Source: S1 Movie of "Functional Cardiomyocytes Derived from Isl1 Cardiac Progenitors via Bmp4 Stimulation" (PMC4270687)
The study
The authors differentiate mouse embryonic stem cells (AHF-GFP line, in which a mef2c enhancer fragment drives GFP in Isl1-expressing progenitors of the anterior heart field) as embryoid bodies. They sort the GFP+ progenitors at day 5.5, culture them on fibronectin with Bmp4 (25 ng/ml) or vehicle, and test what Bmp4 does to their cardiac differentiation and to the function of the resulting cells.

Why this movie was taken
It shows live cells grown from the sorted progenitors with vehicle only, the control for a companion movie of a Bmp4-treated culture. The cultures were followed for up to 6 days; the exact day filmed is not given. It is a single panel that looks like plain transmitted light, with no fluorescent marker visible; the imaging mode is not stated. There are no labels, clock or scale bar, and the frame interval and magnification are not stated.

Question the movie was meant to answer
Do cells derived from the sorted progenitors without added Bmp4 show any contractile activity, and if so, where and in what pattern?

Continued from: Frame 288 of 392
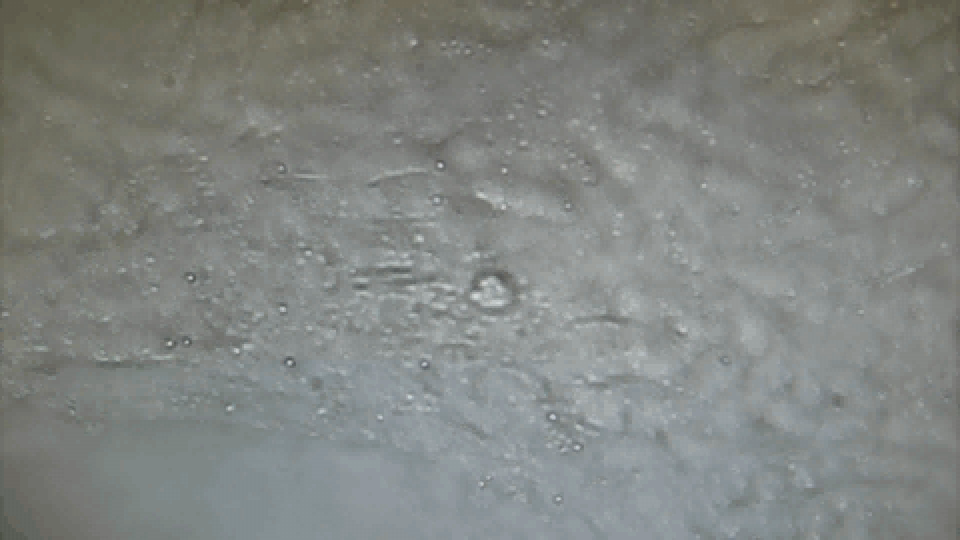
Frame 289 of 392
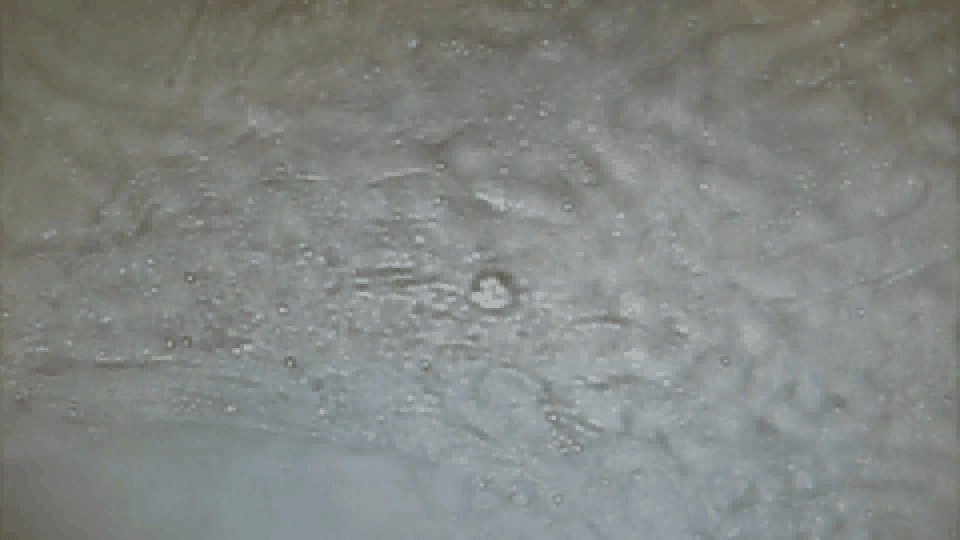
The contractile patch stays relaxed across this single frame step. The rounded body, the cells just beyond it, the streaked cells and granules on both sides of the band keep their positions and spacing.

The long, thin cell edge toward the periphery looks longer and more continuous, but it has not grown. Cell edges sharpen and granules fade across the whole sheet at once, as at frames 97 and 169, and these steps fall at multiples of 24 frames, which points to image encoding. Real protrusion needs actin assembly and would advance gradually in individual cells. The beats come about 65 frames apart, so this 24-frame cycle does not produce them.

One step is too short to contain a beat. The patch is simply within its usual pause.

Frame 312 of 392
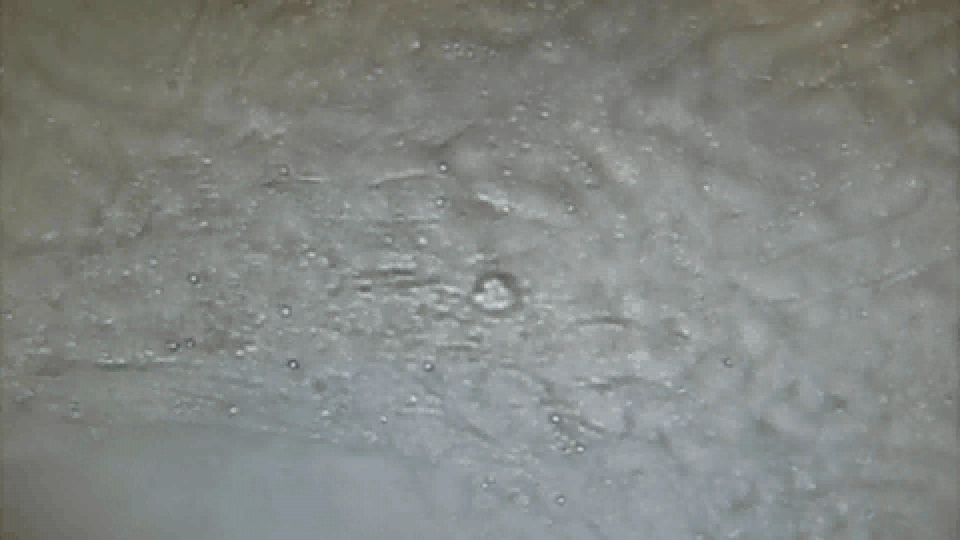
The contractile patch remains at rest. The rounded body, the cells just beyond it, the granule below the streaks and the granules above the band hold nearly still until about frame 308. They then step the same way by almost the same distance, and so do granules far out on the sheet. A beat would have drawn in the cells beside the rounded body most, so this is the field shifting, not a pull carried through cell adhesions.

The rest has lasted about fifty frames since the fourth beat, about as long as the earlier pauses. The cells beside the body hold their resting spacing, so relaxation at the active site was complete and each twitch starts from the same resting length. The surrounding layer holds a steady balance between cytoskeletal tension and adhesion to fibronectin, which several cell types could maintain.

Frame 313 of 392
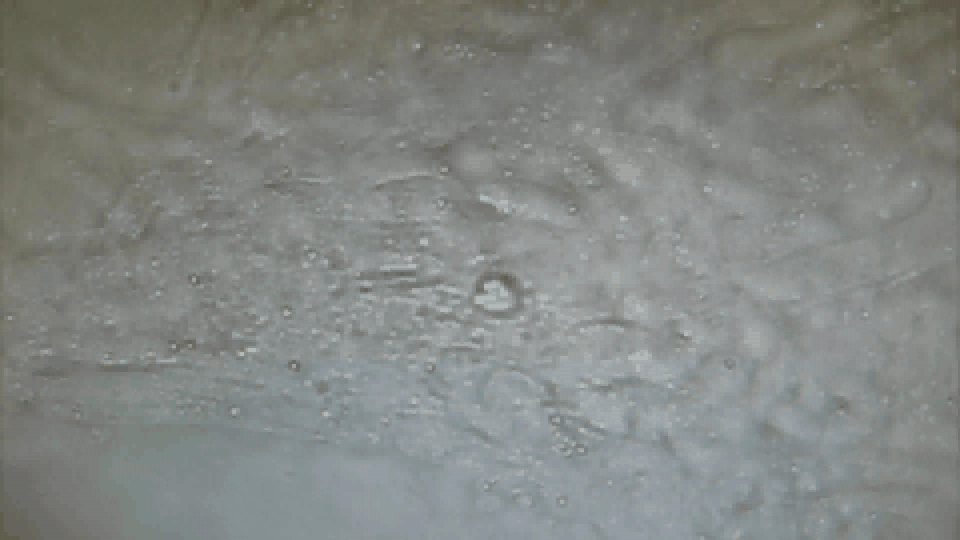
The contractile patch is still relaxed across this single frame step. The rounded body, the cells just beyond it, the granules beside the streaks and those far out on the sheet all shift the same way by about the same small amount, so no cell is drawing its neighbours inward.

Curved cell borders below the rounded body and toward the periphery look more complete, but these cells have not spread or formed new contacts. Borders sharpen and granules fade across the whole sheet at once, repeating the 24-frame encoding change noted at frame 289.

The last beat began about 68 frames ago. Earlier beats were 60-70 frames apart, so the patch is due to contract if its pacing holds.

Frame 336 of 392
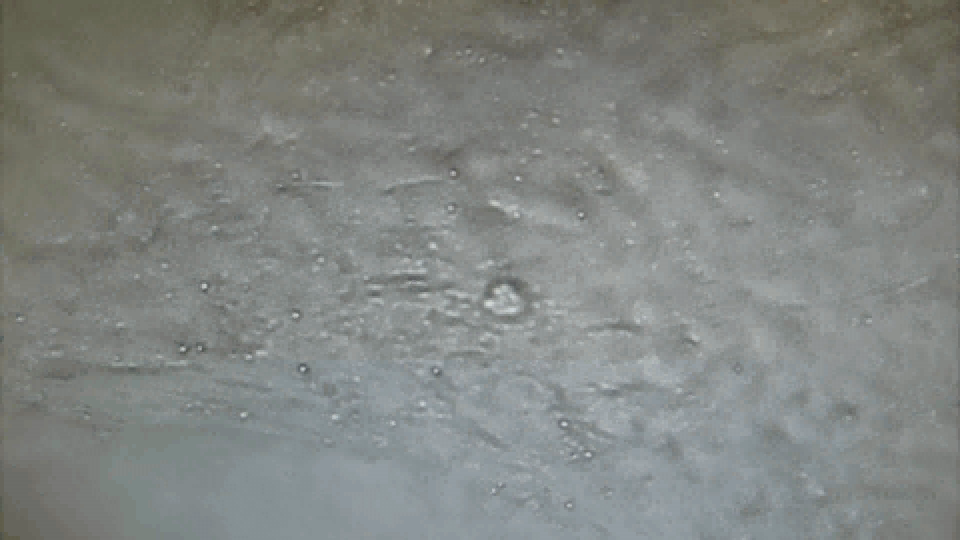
The patch around the rounded body beats for the fifth time, about 72 frames after the fourth. From frame 317 the cells just beyond the body are drawn along the band toward it. They peak near frame 325 and are back by about 330. The rounded body follows by less, the streaked cells shift across the band, and granules on the far side of the streaks edge toward the body. All this is superimposed on a drift of the whole field, which carries the outer granules by nearly equal distances.

The beat keeps the site, direction, size and duration of the earlier ones, as expected if the same group of cells is excited each time. Probably these cardiomyocytes are electrically linked, since the patch twitches as one. The drag fades with distance, so the sheet around it seems to be pulled passively. Spacing between beats varies by several frames, so the pacing is regular but not clock-like.

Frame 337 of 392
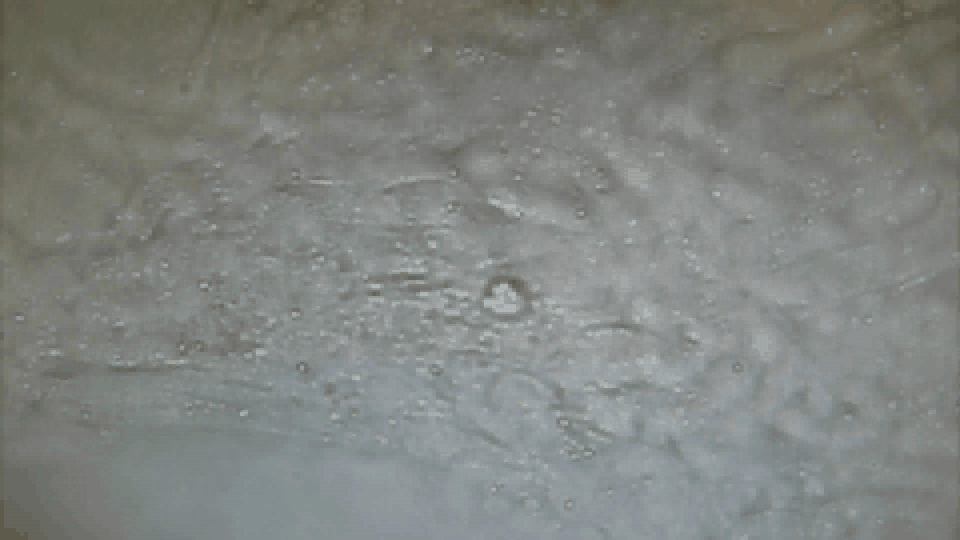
The contractile patch has relaxed and stays still across this single frame step. The rounded body, the cells just beyond it, the streaked cells and the granules below the band show no local pull.

Curved borders above the band and below the rounded body reappear all at once while granules fade across the sheet. This is the same 24-frame encoding refresh, not spreading or rounding of cells. The restored outlines do suggest a mixed layer, with broader, curved cells next to the elongated, aligned ones. That could reflect different fates or only local crowding and tension, and without markers neither can be assigned. The beats centre on the rounded body and the cells beside it, so elongation within the streaks does not by itself mark the contractile cells.

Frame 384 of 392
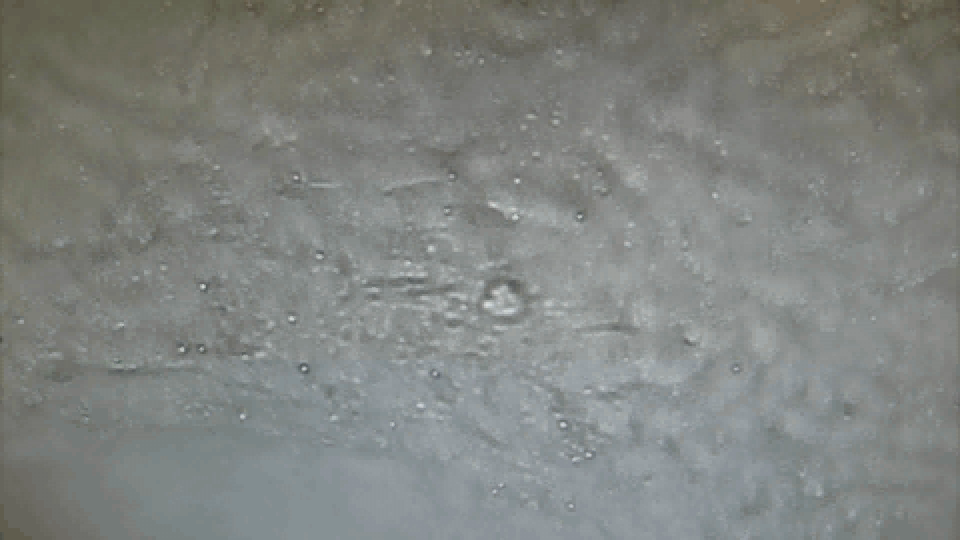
The patch around the rounded body rests for most of this interval, then begins its sixth beat at the very end. The whole layer first makes one slow out-and-back excursion across the band's long axis, outward until about frame 353 and back by about 376-384. The cells beyond the body keep their spacing with the rest, so this is movement of the field. At frame 383 the cells beyond the body jerk along the band toward it, and by 384 they have covered more than half of their usual beat displacement.

This onset comes about 66 frames after the fifth and has the same abrupt start along the same axis. The contrast is useful: the slow excursion moves everything together across the band, while the beat moves only the patch, along it. Probably a new action potential has just released calcium in the same cardiomyocytes. Curved borders reappear and then fade with the 24-frame encoding cycle, not through remodelling.

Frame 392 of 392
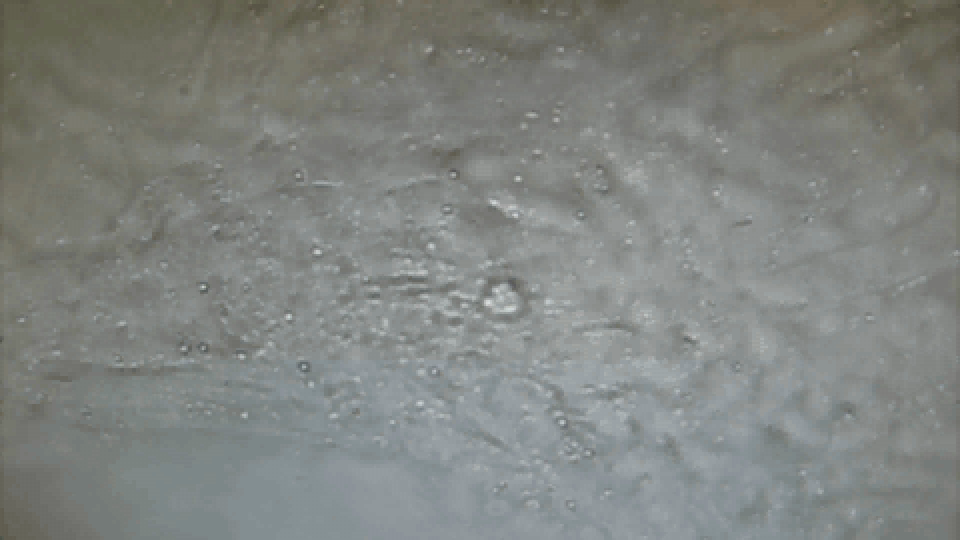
The patch around the rounded body completes the shortening of its sixth beat and is starting to relax as the movie ends. The cells just beyond the body stay drawn along the band toward it through about frame 391, then begin to return at 392. The encoding refresh at frame 385 sharpens borders across the sheet but does not cause this pull, which began before it.

Over the whole movie these vehicle cells show weak but rhythmic local contraction, with onsets near frames 50, 110, 180, 245, 317 and 383, about 67 frames apart on average. The same patch moves each time, and the outer sheet hardly follows. Some progenitors have therefore probably become spontaneously beating cardiomyocytes without added Bmp4. The still cells around them could be cardiomyocytes that are inactive or uncoupled, smooth-muscle-like cells or other derivatives. One field of unknown time scale cannot give the true rate or the fraction of cells that beat, and it cannot by itself show what Bmp4 changes.

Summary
Sorted anterior heart field progenitors can become cardiomyocytes, smooth muscle or endothelium in other work. Only cells with organised myofibrils and cycling calcium should beat visibly, drawing attached neighbours in and releasing them. Here, without added Bmp4, the progeny form a nearly continuous adherent layer with one band of aligned, elongated cells and a rounded body at its end.

A patch around that body beats six times, with onsets near frames 50, 110, 180, 245, 317 and 383. The first five beats each last about 15 frames: fast shortening, a short hold and a slightly slower return. The sixth is only starting to relax at the last frame. The largest movement is just beyond the body, where a landmark moves along the band toward it by about a quarter of the body's width. Between beats the patch rests. The layer also drifts, rotates and changes slightly in magnification as a whole, but these shared changes do not produce the local beats.

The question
Yes: these cells contract without added Bmp4, weakly, locally and rhythmically. The intervals are 60-72 frames, about 67 on average, so the pacing is regular but not clock-like. If the movie plays at ordinary video rate, that would be a beat about every two to three seconds, which is a guess because the frame interval is not stated. Cells on both sides of the patch are drawn inward and the outer sheet hardly moves. The rhythm makes cardiomyocytes the likely source, but no marker or calcium signal confirms it. In the Bmp4 companion, beats come about every 62 frames and move a larger share of the field (about 44% of tracked regions, against 14% here). With one field each and unstated magnification, that difference only suggests an effect of Bmp4.

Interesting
1. One patch beats while the surrounding sheet stays passive. A few coupled cardiomyocytes amid non-contractile or uncoupled cells could do this. Confidence in the rhythm is high, in the coupling explanation low to moderate. Calcium imaging, with later cTnT and connexin 43 staining, would test it.

2. The pull is greatest at and just beyond the rounded body, while the streaked cells mostly shift across the band by less. Alignment alone therefore does not mark the contractile cells. This could reflect different fates, or passive cells aligned by repeated pulling. Confidence in the location is moderate to high, in its meaning low. Staining for cardiac, smooth muscle and endothelial markers in the filmed field would separate these.

3. The rounded, refractile body rides with each beat, so it is attached to the moving tissue. It could be a dying cell, a cell rounded for mitosis or a small clump, possibly lying over the contractile cells. Confidence in attachment is high, in identity low. Viability dye, phospho-histone H3 staining and focusing through the patch would help.

